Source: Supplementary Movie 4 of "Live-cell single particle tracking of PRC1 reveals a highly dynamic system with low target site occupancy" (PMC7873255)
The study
The authors use genome editing and single particle tracking in live mouse embryonic stem cells to study how Polycomb repressive complex 1 (PRC1), a chromatin-based repressor of transcription, interacts with chromatin. RING1B is a core PRC1 subunit.

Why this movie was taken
It is an example of the slow tracking mode (2 Hz, 0.5 s exposures, low laser power), used to measure how long single molecules stay in place. Both copies of the Ring1b gene carry a HaloTag, labelled with the photoactivatable dye PA-Halo-JF549. A limited number of dye molecules were switched on with 405 nm light before filming, with no further activation afterwards; 561 nm light excites them. With these long exposures, a slow or immobile molecule gives a sharp spot and a fast-moving one is blurred. A spot can be lost through unbinding, bleaching or leaving focus. One greyscale channel, HILO illumination, cropped to a region containing cells; no structures are labelled. The printed clock runs from 0.0 to about 299 s; some file frames may be repeats. Scale bar 5 µm.

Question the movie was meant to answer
How long do individual RING1B molecules remain visible at one place, and does this differ between molecules?

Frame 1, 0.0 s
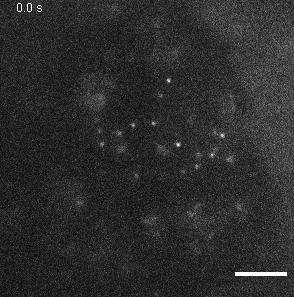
RING1B is the catalytic core of PRC1, the Polycomb complex that ubiquitylates histone H2A (H2AK119ub1) and helps keep developmental genes silent in embryonic stem cells. Known work shows that different PRC1 assemblies reach chromatin through different partners: CBX proteins in canonical PRC1 read H3K27me3, while variant forms use other subunits, such as KDM2B, which binds CpG islands. A RING1B molecule therefore alternates between diffusing through the nucleoplasm and being held on chromatin, and this experiment asks how long each hold lasts.

Because both Ring1b alleles carry the HaloTag, all the RING1B is tagged, but only a sparse, photoactivated subset is visible. At the start, about a dozen molecules stay put through the half-second exposure and form compact spots, most in a zone about 13 µm across, probably one or two nuclei, though no nuclear marker confirms this. These are probably chromatin-bound. Fainter, spread-out patches nearby could be RING1B moving during the exposure or molecules out of focus. Freely diffusing RING1B would blur into the background, so the spots cannot give the bound fraction. One frame shows immobility, not duration; bleaching will also limit how long each molecule can be followed.

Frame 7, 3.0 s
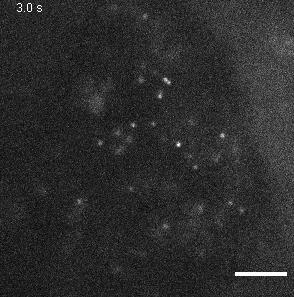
RING1B molecules already separate into holds of very different length. At least seven, including the brightest, keep their positions in every exposure across the 3 s, as expected if chromatin pins them; their true residence is longer than this window. Others stay only briefly: one molecule toward the nuclear zone's outer side is sharp until 1.0 s and gone at 1.5 s, and another is sharp in a single exposure.

Beside the brightest molecule, a diffuse patch tightens into a compact spot at 1.0–1.5 s, spreads again, then vanishes. This is probably one RING1B slowing briefly on chromatin and moving off, perhaps a failed or nonspecific contact, although passage through focus could look similar. At 2.5 s a new molecule settles about 0.4 µm from a persistent one and is still there at 3.0 s. With no new photoactivation, it probably came from the mobile, already activated pool. The losses alone cannot separate unbinding from bleaching.

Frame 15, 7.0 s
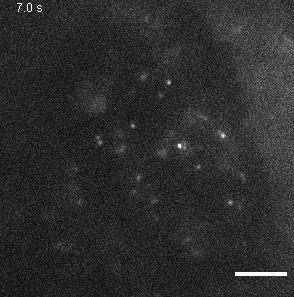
RING1B molecules keep exchanging between motion and short holds while a stable subset stays pinned. At least six stay near their positions for these 4 s, including the brightest, which has now been held for at least 7 s. That fits firm attachment to chromatin.

Two others make visits lasting seconds. One condenses from a diffuse patch by 3.5 s, is sharp until 5.0 s, blurs at 5.5 s and is gone by 6.5 s. Another tightens at 5.5 s about 0.6 µm from the brightest molecule, is sharp at 6.5 s, and spreads again by 7.0 s. The return to blur favours release or loosening over bleaching, which would end the signal abruptly, but axial movement could mimic it. This second brief visit near the brightest molecule might mark a site-rich, possibly Polycomb-rich region, though chance remains likely.

One of the close pair vanishes between 4.5 and 5.0 s without visible spreading; fast unbinding and bleaching fit equally well.

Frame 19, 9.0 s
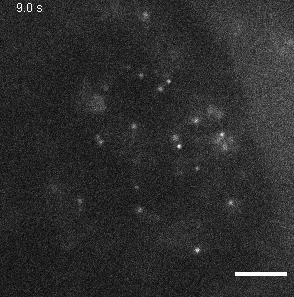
RING1B keeps switching between mobile and held states, and this interval catches a clear capture. A molecule near the lower end of the nuclear zone is still smeared at 7.5 s, becomes compact at 8.0 s and keeps its position through 9.0 s, as expected when PRC1 from the mobile pool engages chromatin. Meanwhile at least five long-held molecules remain in place, the brightest now for at least 9 s.

Other contacts are shorter. Two molecules sharp at 7.5 s have blurred by 8.0 s. Beside the brightest, diffuse signal is followed by a spot at 8.0 s, which lies about 0.5 µm farther away at 8.5 s and spreads by 9.0 s. If this is the visitor seen earlier, repeated local sampling explains these visits better than independent arrivals at a site-rich region.

One molecule near the top is displaced by about 0.6 µm between 7.5 and 8.5 s while its neighbour stays fixed, ruling out whole-nucleus drift. Its signal is smeared at 8.0 s, midway through the move, so it probably let go and was caught again nearby, though replacement by a second molecule is possible.

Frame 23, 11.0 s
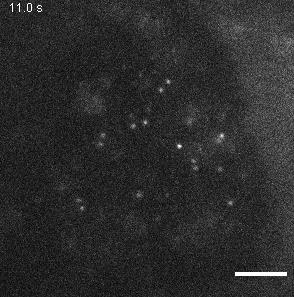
RING1B continues to turn over at individual sites, and one hold can now be timed from start to finish. The molecule captured near the lower end of the nuclear zone stays sharp through 10.5 s and is gone at 11.0 s, a visible hold of about 3 s. It shows no spreading first, so rapid release and bleaching remain equally possible. The brightest molecule has been held for at least 11 s, and several others keep their positions too.

The mobile pool is probably supplying new contacts: two molecules become compact at 9.5 s, each about 0.75 µm from a held one, and a third appears at 10.5 s. All three remain at 11.0 s. Whether these neighbours share a Polycomb-rich domain is untested.

Other contacts fail quickly. The visitor beside the brightest molecule disperses after 9.0 s, while a molecule sharp at 9.0 s leaves only diffuse signal nearby at 9.5 s, more consistent with loosening or release than with bleaching, although loss of focus could look similar.

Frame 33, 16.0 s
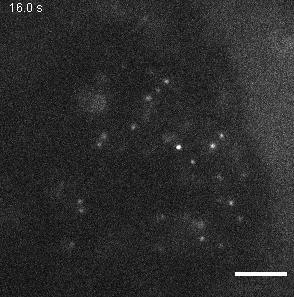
RING1B's held population outlasts this interval while loosely held and mobile molecules keep turning over around it. At least eight molecules remain near their 11.0 s positions; the brightest has now been held for at least 16 s. Several wander by 0.1–0.2 µm in different directions, as expected if they ride on locally moving chromatin.

One capture looks gradual. Next to a held molecule at the outer side of the nuclear zone, RING1B signal is diffuse at 12.5–13.5 s, tightens by 14.5 s and is sharp at 16.0 s, about 1.3 µm from its neighbour. PRC1 probably made weak local contacts before being held firmly, although movement into focus could look similar. Another molecule, compact from 13.5 s, is still nearby at 16.0 s.

Other holds end. One sharp spot at 11.0 s leaves only diffuse signal at 12.0 s, favouring release, whereas the lower member of a close pair is simply gone, so bleaching remains possible. Diffuse signal beside the brightest molecule at 13.5–15.0 s never sharpens into a separate spot, perhaps RING1B passing without a lasting hold.

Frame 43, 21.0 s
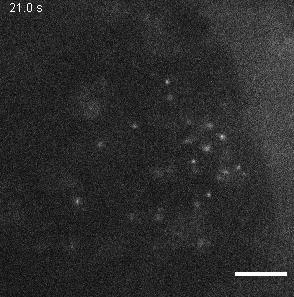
RING1B's brightest hold now ends: the brightest molecule is still compact at 20.0 s and gone by 20.5 s, after at least 20 s in place. Its brightness stays level and then vanishes in one step, as expected of a single dye on one molecule, and no loosening comes first, so bleaching and fast unbinding fit equally well. A faint smear about 1 µm away at 21.0 s might be the released molecule, but could be another. A second held molecule, farther down the nuclear zone, is lost in the same second. These are not the longest holds: the top molecule and one on the inner side have been present in every exposure since 0.0 s, and at least five held molecules remain.

New holds still form. Diffuse RING1B at 18.5 s tightens into a spot by 19.5 s and stays through 21.0 s, probably a capture from the mobile pool. A visitor about 1 µm from the brightest molecule is compact at 17.0 s but only diffuse signal by 17.5 s, another brief contact.

One held molecule softens at 18.5 s, is smeared at 19.0 s and is compact about 0.6 µm away by 19.5 s, while its neighbour stays put. Release followed by rebinding nearby fits this better than chromatin movement, although replacement by another molecule is possible.

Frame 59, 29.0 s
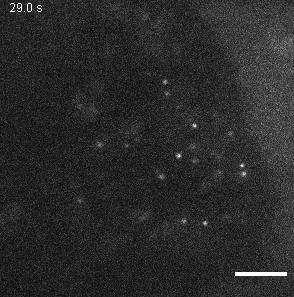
RING1B's pool of held molecules is being renewed: several sites persist, while others end and new captures replace them. The top molecule, a close pair at the outer side of the nuclear zone and one central molecule keep their sites across these 8 s, so chromatin probably still holds them. The top one has now been present in every exposure since 0.0 s, at least 29 s. The central one is dimmer and softer by 29.0 s, perhaps loosening or leaving focus.

Two captures stand out. One RING1B near the centre is absent at 24.0 s, barely visible at 24.5 s and at full brightness from 25.0 s, where it stays to 29.0 s; another is compact by 27.5 s, after faint signal about 0.6 µm away, and sharper at 29.0 s.

The bright outer molecule stays until 24.5 s and is replaced by diffuse signal more than 1 µm away at 25.0 s, compatible with release. A lower molecule is lost by 24.0 s without such signal, so bleaching remains equally possible.

At the lower end, RING1B is held near one site at 23.5–26.5 s, then spots appear 1–2.5 µm away. Hopping between sites or separate arrivals could explain this.

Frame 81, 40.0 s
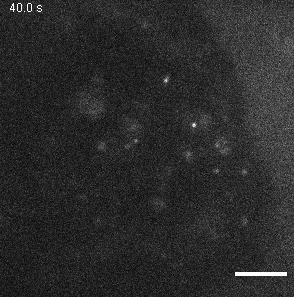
RING1B's held population thins over these 11 s as losses outpace captures: about a dozen compact spots become about half as many, plus several diffuse patches. With no new photoactivation, bleaching probably contributes. The longest holds still stand out. The bright molecule near the nuclear zone's centre, the upper member of the top pair and the lower member of the outer pair keep their sites at every sampled time, although the last dims.

The top pair's lower member sits about 0.75 µm from its partner at 31.0–34.5 s, but 1.3 µm at 36.5 s, and is gone by 38.0 s. Since its partner stays fixed, it probably moved locally, loosened or was replaced.

Soft RING1B signal inward of the outer pair tightens by 34.5 s and remains to 40.0 s, a probable capture. Another molecule, compact at 36.5–38.0 s, is diffuse nearby at 40.0 s, and a lower one becomes diffuse by 34.5 s; both favour release. The large diffuse patch at the inner side persists throughout, so out-of-focus bound RING1B now seems likelier than free diffusion.

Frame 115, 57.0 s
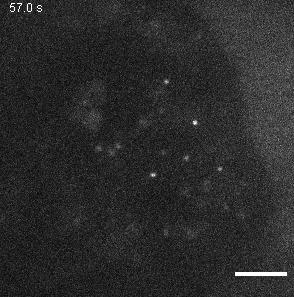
RING1B captures now roughly keep pace with losses, so the thinning seen by 40.0 s does not continue, and seven to ten compact molecules remain. The top molecule has been present in every exposure since 0.0 s, at least 57 s, and the bright central one since 25.0 s, at least 32 s. Neither loosens, so both are probably stably bound to chromatin.

The outer pair is now gone: its dim remaining member is last seen at 44.5 s and absent at 45.0 s, without spreading. The molecule that tightened inward of it around 34.5 s stays, and is brighter by 48.5 s, through better focus or firmer binding. It is now the outermost long hold.

In the lower centre, diffuse RING1B at 48.5 s is followed by a sharp spot about 0.8 µm away by 51.5 s, which stays to 57.0 s, a probable capture from the mobile pool. A contact 1.75 µm from the central molecule is far shorter: absent at 45.5 s, sharp at 48.5 s, blurred nearby at 51.5 s, gone by 54.0 s. This favours release.

Below the centre, a molecule compact until 39.5 s spread at 40.0 s and is gone by 41.0 s; RING1B is seen near that place again at 54.0–57.0 s, either rebinding or a new arrival.

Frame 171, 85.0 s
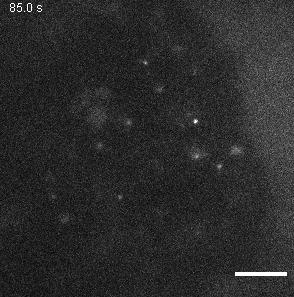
RING1B now shows the long end of its hold times. The top molecule is present in every exposure from 0.0 to 60.0 s and gone at 60.5 s, a hold of at least 60 s that ends in one step. The bright central molecule has now been followed for just as long, from 25.0 to 85.0 s. It moves only about 0.15 µm over this interval and stays sharp at steady brightness, so stable attachment of one molecule to chromatin is far likelier than repeated replacement. The outermost molecule, compact since about 34.5 s, also stays, though it dims at 66.5 s. An inner molecule persists throughout these 28 s as well.

Other holds are shorter. The lower-centre molecule captured around 51 s is gone by 61.5 s with no diffuse signal nearby, leaving unbinding and bleaching open. In the lower part of the zone, a faint, rather soft RING1B signal keeps one place to about 78 s and is gone by 80.5 s, perhaps a molecule held slightly out of focus.

RING1B about 1 µm from the lost top molecule persists to 85.0 s. Its soft signal was already there before 60.0 s, so it is a separate molecule rather than the top one relocated. Inward of the outermost molecule, a soft patch remains from 61.5 s and gains a compact core at 85.0 s: axial movement, firmer binding or a second molecule could explain it.

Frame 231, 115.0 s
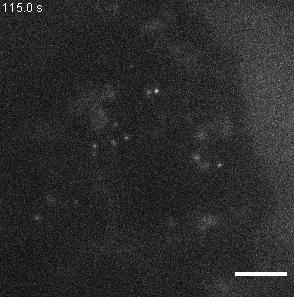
RING1B's bright central hold ends here, while a few others continue at their sites. The central molecule is last seen at 86.5 s and gone at 87.0 s, after at least 61 s. It drops from full brightness in a single exposure, as one dye on one molecule should. A diffuse molecule about 1.2 µm away was already there at 86.5 s, so it is not the released one, and nothing else shows release; fast unbinding and bleaching remain equally possible.

The outermost molecule stays put, now for at least 80 s if it is one molecule, so stable chromatin binding is likely. The RING1B signal inward of it keeps its place within about 0.2 µm, making sustained attachment likelier than a passing contact, although it is broader than a focused single molecule. A neighbour 1.4 µm away, seen only at 95.0 s, lasted under 10 s.

Near the top, a soft molecule at 85.0 s keeps its site within about 0.3 µm and is sharp and bright by 110.0–115.0 s, through firmer binding or better focus. On the inner side three compact spots are seen at 115.0 s. One was captured abruptly, absent at 112.5 s and in place from 113.0 s, while another is seen only briefly.

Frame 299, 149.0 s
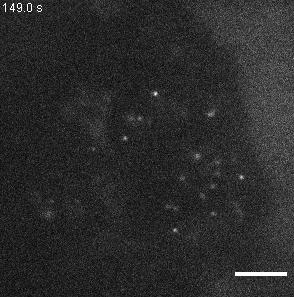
RING1B's long-held class becomes clearer: four molecules keep their sites across these 34 s. The top one, followed almost without a gap since 65.0 s, and the one inward of the outermost molecule, if each is a single molecule, have been held for at least 64 s. Two of the three inner spots seen at 115.0 s also persist, while the third is gone by 120.5 s, so neighbouring contacts differ greatly in duration.

The outermost molecule stays compact until 134.0 s, about 100 s after it tightened. It then dims and is overrun by diffuse RING1B beside it, but a compact spot is back within about 0.3 µm at 138–142 s and 145–149 s. Loosening with recapture, a passing loss of focus or arrival of another molecule all fit; plain release does not.

Lower down, sharp RING1B sits at one place from 134 to 138 s, at a second 0.5 µm away from 140 to 144 s, and at a third about 0.65 µm farther from 146 to 148 s. The stops follow one another with short gaps, so one molecule probably hopped between chromatin sites, though separate arrivals are possible. At 148.5–149.0 s several more spots scatter across this part of the zone, probably brief contacts by mobile RING1B; some could even be one molecule pausing repeatedly within an exposure.

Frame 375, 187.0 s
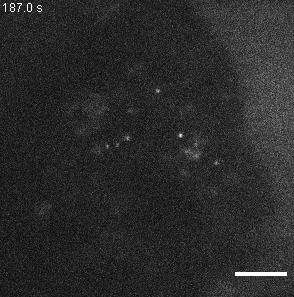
RING1B's short and long holds separate clearly here. The scattered lower spots of 149.0 s are nearly all gone by 150.5 s, which fits contacts of a second or so by mobile molecules and not a lasting improvement in focus. One of them lasts until 151.5 s. Several outer molecules likewise appear only briefly.

By contrast, an inner molecule has been present in every exposure since 113.0 s, at least 74 s, and chromatin probably holds it firmly. The top site also stays occupied, but between 171.5 and 172.5 s its spot softens and moves by about 0.45 µm, then stays at the new place. Release with rebinding next door, or replacement, fits better than one unbroken hold. The innermost neighbour blurs in place by 180.5 s, through loosening or loss of focus.

A clear capture occurs in the centre: RING1B is diffuse at 164.0 s, sharp at 164.5 s, smeared for a moment around 166 s as if only loosely held, then stays compact to 187.0 s. The outermost site, overrun by diffuse signal at 161.5 s, holds a compact spot again from about 163 s to the end of this interval, within about 0.3 µm of its earlier place.

The long-lived signal inward of it stays but spreads repeatedly, so I am now less sure it is one firmly bound molecule; several loosely held ones are possible.

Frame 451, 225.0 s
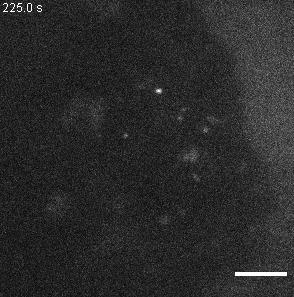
RING1B's stable class now includes an unusually long occupancy, while a well-followed shorter hold ends. The top site, occupied almost without a break since 65.0 s, doubles in brightness at 223.5 s, after a second spot appears against the first at 222.5–223.0 s. A twofold step is what one extra labelled RING1B should give, so a second molecule has joined it within about half a micrometre. The inner molecule keeps its site across these 38 s and is probably still chromatin-bound.

The central molecule captured at 164.5 s is sharp at 223.0 s and gone at 223.5 s, after at least 58 s at steady brightness. Softer signal 1.6 µm away was already there before the loss, so it is not the released molecule, and unbinding and bleaching remain open. A neighbour about 1 µm from it stays from 195.5 to 206.0 s, while one below lasts about 21 s.

The outermost site empties at about 191 s, stays empty for some 5 s, and holds a dimmer spot at the same place from 197 to about 220 s. Recapture at one binding region fits, although dye blinking or a focus change could look the same.

The RING1B signal inward of it alternates between compact and diffuse, again suggesting several loosely held molecules or movement through focus.

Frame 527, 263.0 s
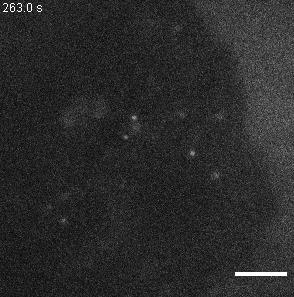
RING1B's longest occupied site empties by visible release. The second molecule at the top site leaves first: brightness falls back by half at 228.5 s, so the shared stay lasted about 5 s. The remaining molecule is sharp at 235.5 s, spreads into a broad blur at 236.0 s, tightens again by 237.5 s about 0.8 µm away, and is gone at 238.5 s. Bleaching cannot explain light that spreads and then sharpens elsewhere; this is probably RING1B coming off chromatin, sampling nearby and touching down once more, although replacement cannot be excluded.

The inner molecule barely moves and has been present in every exposure since 113.0 s, at least 150 s, probably on chromatin.

RING1B inward of the former outermost site is diffuse at 225.0 and 250.5 s but compact in between and afterwards at the same place. This recovery fits one tethered molecule loosening or moving axially, though several remain possible. Another outer site more than doubles in brightness from 242.0 to 245.0 s while its neighbour does not, so a second occupant staying about 3 s is likelier than a field-wide focus change; that site is lost after 259.5 s.

A new capture appears about 2 µm from the inner molecule, soft at 256.0 s and sharp at 256.5 s, and persists to 263.0 s.

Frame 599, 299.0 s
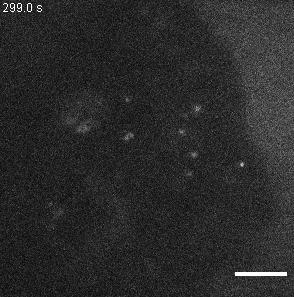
RING1B ends the movie as it began, with a few molecules firmly held while others touch chromatin only briefly. One capture dominates: RING1B appears near the centre at 265.0 s and stays close to that site through 299.0 s. This hold of at least 34 s is cut short only by the recording. The RING1B site inward of the former outermost molecule also stays occupied. Its repeated return to compact form at the same place fits tethering, with neighbours joining at 269.0 and 287.0 s.

Of the two inner molecules, the upper is sharp until 281.0 s, spreads about 0.6 µm away at 281.5 s and is gone by 282.5 s, after a hold of 25 s. Spreading before loss favours release over bleaching. RING1B touches the same neighbourhood again at 284.5–287.0 s, either the same molecule rebinding or another. The lower one stays put, now present in every exposure since 113.0 s, at least 186 s, then looks double at 299.0 s, probably a second RING1B arriving.

By contrast, the brightest molecule stays only from 268.5 to about 271 s, and an outer one from 280.5 to about 282 s. RING1B visibility thus spans seconds to minutes, although bleaching and unseen replacement prevent reading these times directly as binding lifetimes.

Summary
RING1B, the catalytic core of PRC1, alternates between diffusing through the nucleus and being held, probably on chromatin. Only a sparse activated subset is visible, and in half-second exposures held molecules form compact spots while moving ones blur. At 0.0 s about a dozen were held. Over the first 21 s, many contacts lasted from under a second to a few seconds, such as a capture at 8.0 s that was lost by 11.0 s, while the brightest molecule stayed for at least 20 s. Visible spots fell to about half by 40.0 s, probably partly through bleaching, but new captures continued. The top molecule was present in every exposure from 0.0 to 60.0 s, a central one from 25.0 to 86.5 s, and a later central one from 164.5 to 223.0 s. At 149.0 s a burst of scattered spots was nearly all gone within about 1.5 s. A second top site was occupied from 65.0 to 235.5 s, with a sideways step at 172 s, and one inner molecule was present in every exposure from 113.0 s to the end. At 299.0 s a few molecules were still held, including one captured near the centre at 265.0 s.

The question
This movie answers partly. Individual RING1B molecules clearly differ in how long they remain visible at one place, from about half a second to about a minute for well-followed single molecules, and more than three minutes for one site, still occupied at the end. When compact spots are linked from exposure to exposure, about 44% are seen once only and three quarters for 2 s or less, while about 2% stay longer than 30 s; missed detections break some tracks, so these shares are approximate. Some losses are abrupt drops from steady brightness, where unbinding and bleaching cannot be told apart; others spread first (236.0 s, 281.5 s), which favours release. Neighbours seen together ended at different times, so illumination or field-wide focus alone is an unlikely explanation. In the study's companion movie taken once every 30 s, 29% of spots had a spot within about 0.5 µm 30 s later and 16% after 90 s, against 3–4% by chance, so sites occupied for over a minute are not peculiar to this cell. Residence times are not established: bleaching and focus loss shorten tracks, whereas rebinding or replacement lengthens them. One movie cannot show whether there are distinct binding classes or a continuum; for the PRC1 subunit CBX7 in the same cell type, tracking was fitted with a transient (about 0.8 s) and a stable (about 7 s) bound population (PMC5056789).

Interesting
First, RING1B often loosened before it left or sampled nearby before it settled: the top molecule spread at 236.0 s, touched down 0.8 µm away at 237.5 s and was gone at 238.5 s. Weak local sampling may surround firm binding. Moderate confidence, since movement through focus looks similar; test with faster 3D tracking and RING1B mutants lacking chromatin or partner interactions.

Second, extra RING1B joined occupied sites, doubling the top site's brightness at 223.5–228.0 s and more than doubling an outer one's at 242.0–245.0 s, and an emptied outer site was occupied again about 5 s later (197 s). These may be Polycomb-rich domains. Low confidence, since chance overlap and dye blinking are possible; test by co-imaging CBX7 or labelled Polycomb target loci and comparing visits with randomised positions.

Third, some held molecules moved 0.45–0.6 µm in about a second while neighbours stayed fixed (about 8.0, 19.0 and 172 s), usually smeared or softened midway, and one lower spot made three successive stops of 2–5 s between 134 and 148 s. This looks like hopping between nearby sites. Moderate confidence, since replacement is possible; test by tracking RING1B alongside labelled histone H2B or a tagged locus at higher frame rate.

